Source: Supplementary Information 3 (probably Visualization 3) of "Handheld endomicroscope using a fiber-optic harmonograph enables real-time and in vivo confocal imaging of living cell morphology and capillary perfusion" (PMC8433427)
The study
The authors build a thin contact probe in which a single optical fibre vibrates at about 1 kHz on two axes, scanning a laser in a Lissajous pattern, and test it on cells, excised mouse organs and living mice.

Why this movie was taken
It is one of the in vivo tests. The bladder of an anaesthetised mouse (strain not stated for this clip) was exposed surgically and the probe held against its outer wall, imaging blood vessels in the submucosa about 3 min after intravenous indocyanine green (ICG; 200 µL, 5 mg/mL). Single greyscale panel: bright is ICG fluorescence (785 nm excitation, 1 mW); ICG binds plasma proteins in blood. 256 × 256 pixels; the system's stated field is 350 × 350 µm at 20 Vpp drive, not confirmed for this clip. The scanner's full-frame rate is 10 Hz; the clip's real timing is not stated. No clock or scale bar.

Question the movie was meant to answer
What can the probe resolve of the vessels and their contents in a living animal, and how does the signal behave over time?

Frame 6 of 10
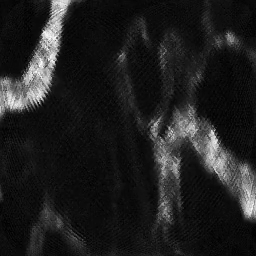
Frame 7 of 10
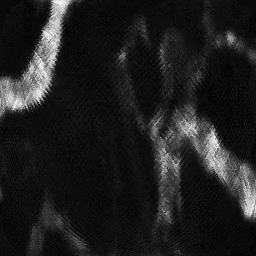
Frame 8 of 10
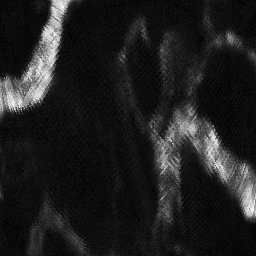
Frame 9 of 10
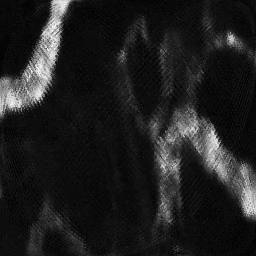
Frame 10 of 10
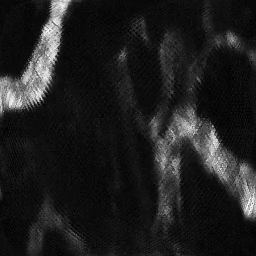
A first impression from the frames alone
One short limb of a thin vessel almost loses its plasma signal while its neighbours keep theirs. Seen: in frame 10 the limb falls nearly to tissue level, while the spot on one side and the limb beyond the apex stay visible, and the apex breaks into alternating bright and dark scan lines. The same limb dimmed less in frames 6-7 and recovered. Known: red cells and leukocytes exclude most plasma-bound dye, so a packed group of cells leaves a dark gap. Inference: a train of red cells or a leukocyte passing or pausing, or a brief local narrowing by a pericyte. The lattice at the apex would fit dye content switching within one frame time. A local depth shift is the main rival, but it would have to spare both neighbours.

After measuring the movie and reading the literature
Blood cells probably darken one capillary stretch briefly
In the last of ten frames, one short stretch of a small bladder blood vessel loses most of its glowing dye while both ends stay bright, probably because undyed blood cells are there, as seems to happen often in a sister movie from the same study.

What could not be tested comes first: there is no cell label, no raw scan timing, no depth step and no frame after the event. The dimming is seen; its cause is inferred.

A thin capillary loop in the bladder wall carries steady dye signal for most of this ten-frame clip. In frame 10 the short limb between a fixed bright spot and the apex falls to 0.41 of its usual level, while the spot (0.95), the apex (1.11) and the limb beyond (0.95) hold. It is one strong event in ten frames; frames 6 and 7 dim weakly at the same limb. No other vessel in the clip shows a deeper relative loss, though a dimmer vessel dips to 0.44 over 2-3 pixels. The drop is far outside pixel noise and the field moves 0.1 px or less. The apex lattice that the first reader noticed is no stronger than in frame 1.

The likely cause is ordinary. The dye stays in plasma, so blood cells leave dark gaps. In a sister clip with the same probe and dye, one thin capillary shows 25 gaps in 12 frames, 4 to 17 px long, with the same lattice edges. The gap here, 10 px at the same threshold, falls inside that range. The authors write that unstained red cells are seen and that fast flow leaves a scan afterimage. Against this, the loop shows a gap in only one of ten frames, and no gap could be followed from frame to frame.

Whether cells paused is open. If one movie frame is one 0.1 s scan, the beam crosses the limb 9 to 16 times, so a low mean suggests cells present for most of the frame. Yet striping relative to the mean is raised in the dark limb and half its pixels still exceed background, so some passes probably met dye. In the sister clip gaps show no memory between frames.

A pericyte narrowing is less likely because the limb fades across its width and changes between single frames. A depth shift would have to spare both flanks, and changes elsewhere do not match frames 6 and 7, but other dim vessels fluctuate too. A reconstruction fault is also not excluded.

Cell shadows in dyed plasma are a standard measurement, and capillary stalls are well described in brain. The paper reports the phenomenon but not this event, and its Fig. 8c still shows the limb lit. It is a real signal with a probable, known explanation, and of low interest.

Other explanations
1. Local narrowing by a pericyte, about 8%. For: the same limb dims in frames 6, 7 and 10. Against: the profile fades across its width rather than narrowing, and it recovers from frame 7 to 8 and nearly vanishes from 9 to 10, fast for a pericyte (established knowledge). No mural-cell label, so not excluded.
2. Depth or focus change, about 10%. For: the loop may run obliquely, and other dim vessels also fluctuate (top-right vessel down to 0.44; dips of 1-12 px on out-of-focus vessels of MOESM2). Against: lateral shift 0.1 px or less, both flanks spared, and the change map outside the loop in frame 10 does not match frames 6 or 7 (r = -0.13, -0.06). No depth step exists to test it.
3. Scan sampling or reconstruction artefact, about 7%. For: stripe contrast is raised in the dark limb and the authors say Visualization 3 is slightly out of phase. Against: the limb is crossed 9-16 times per frame for all phases and crops simulated, unscanned pixels are median-filled, background unchanged. Raw data are not available.
4. Pixel noise: excluded; a drop of about 13 grey levels against a standard error of about 0.7.

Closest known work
Nearest, opened: PMC8433427 (source). Same probe, dye and field; reports unstained red cells in the vessels. Left as new: only the location and size of one unreported gap.
- PMC6610068 (opened, passages): line-scans in mouse brain vessels with dyed plasma, each red cell leaving a shadow. Same optical principle; different organ, dye and scan.
- PMC8754422 (opened, passages): review of brain capillary stalls, mostly by leukocytes, also by pericyte constriction. Same candidate causes; a lasting stall is not shown here.
- PMC8962364 (opened, passages): scores stalls as a sudden signal drop in a capillary segment by OCT angiography. Similar readout; here the drop covers part of a segment in one frame.
- PMC6401070 (not opened): Lissajous two-photon endomicroscope, related instrument only.

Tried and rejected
- Apex lattice as a sign specific to frame 10: its fine-scale variance matches frame 1. Within the dark limb, however, relative striping is raised; kept as evidence against a full-frame pause.
- Focus-like change shared by frames 6, 7 and 10: no correlation outside the loop.
- Narrowing: the profile drops across its width; the apparent centroid shift comes from a constant dim shelf on the inner side.
- A first MOESM2 gap count over 40 frames (0.19 of space-time) mixed in tissue motion; replaced by 12 registered frames (0.13). Drift of up to 6.6 px was corrected by translation only.
- Persistence of MOESM2 gaps between frames: 0.15 against a base rate of 0.13, no memory.
- MOESM1 by eye showed no gap; measured, it shows 14 dips in dim moving vessels, so the earlier impression of absence is withdrawn.
- Out-of-focus vessels of MOESM2 as a quiet control: they also dip (7 and 6 dips), so they are not a clean negative. The wide vessels of this clip are (none below 0.85).
- My first comparison set 13 px (below 0.6) against gaps counted below 0.5; the matched figure is 10 px.

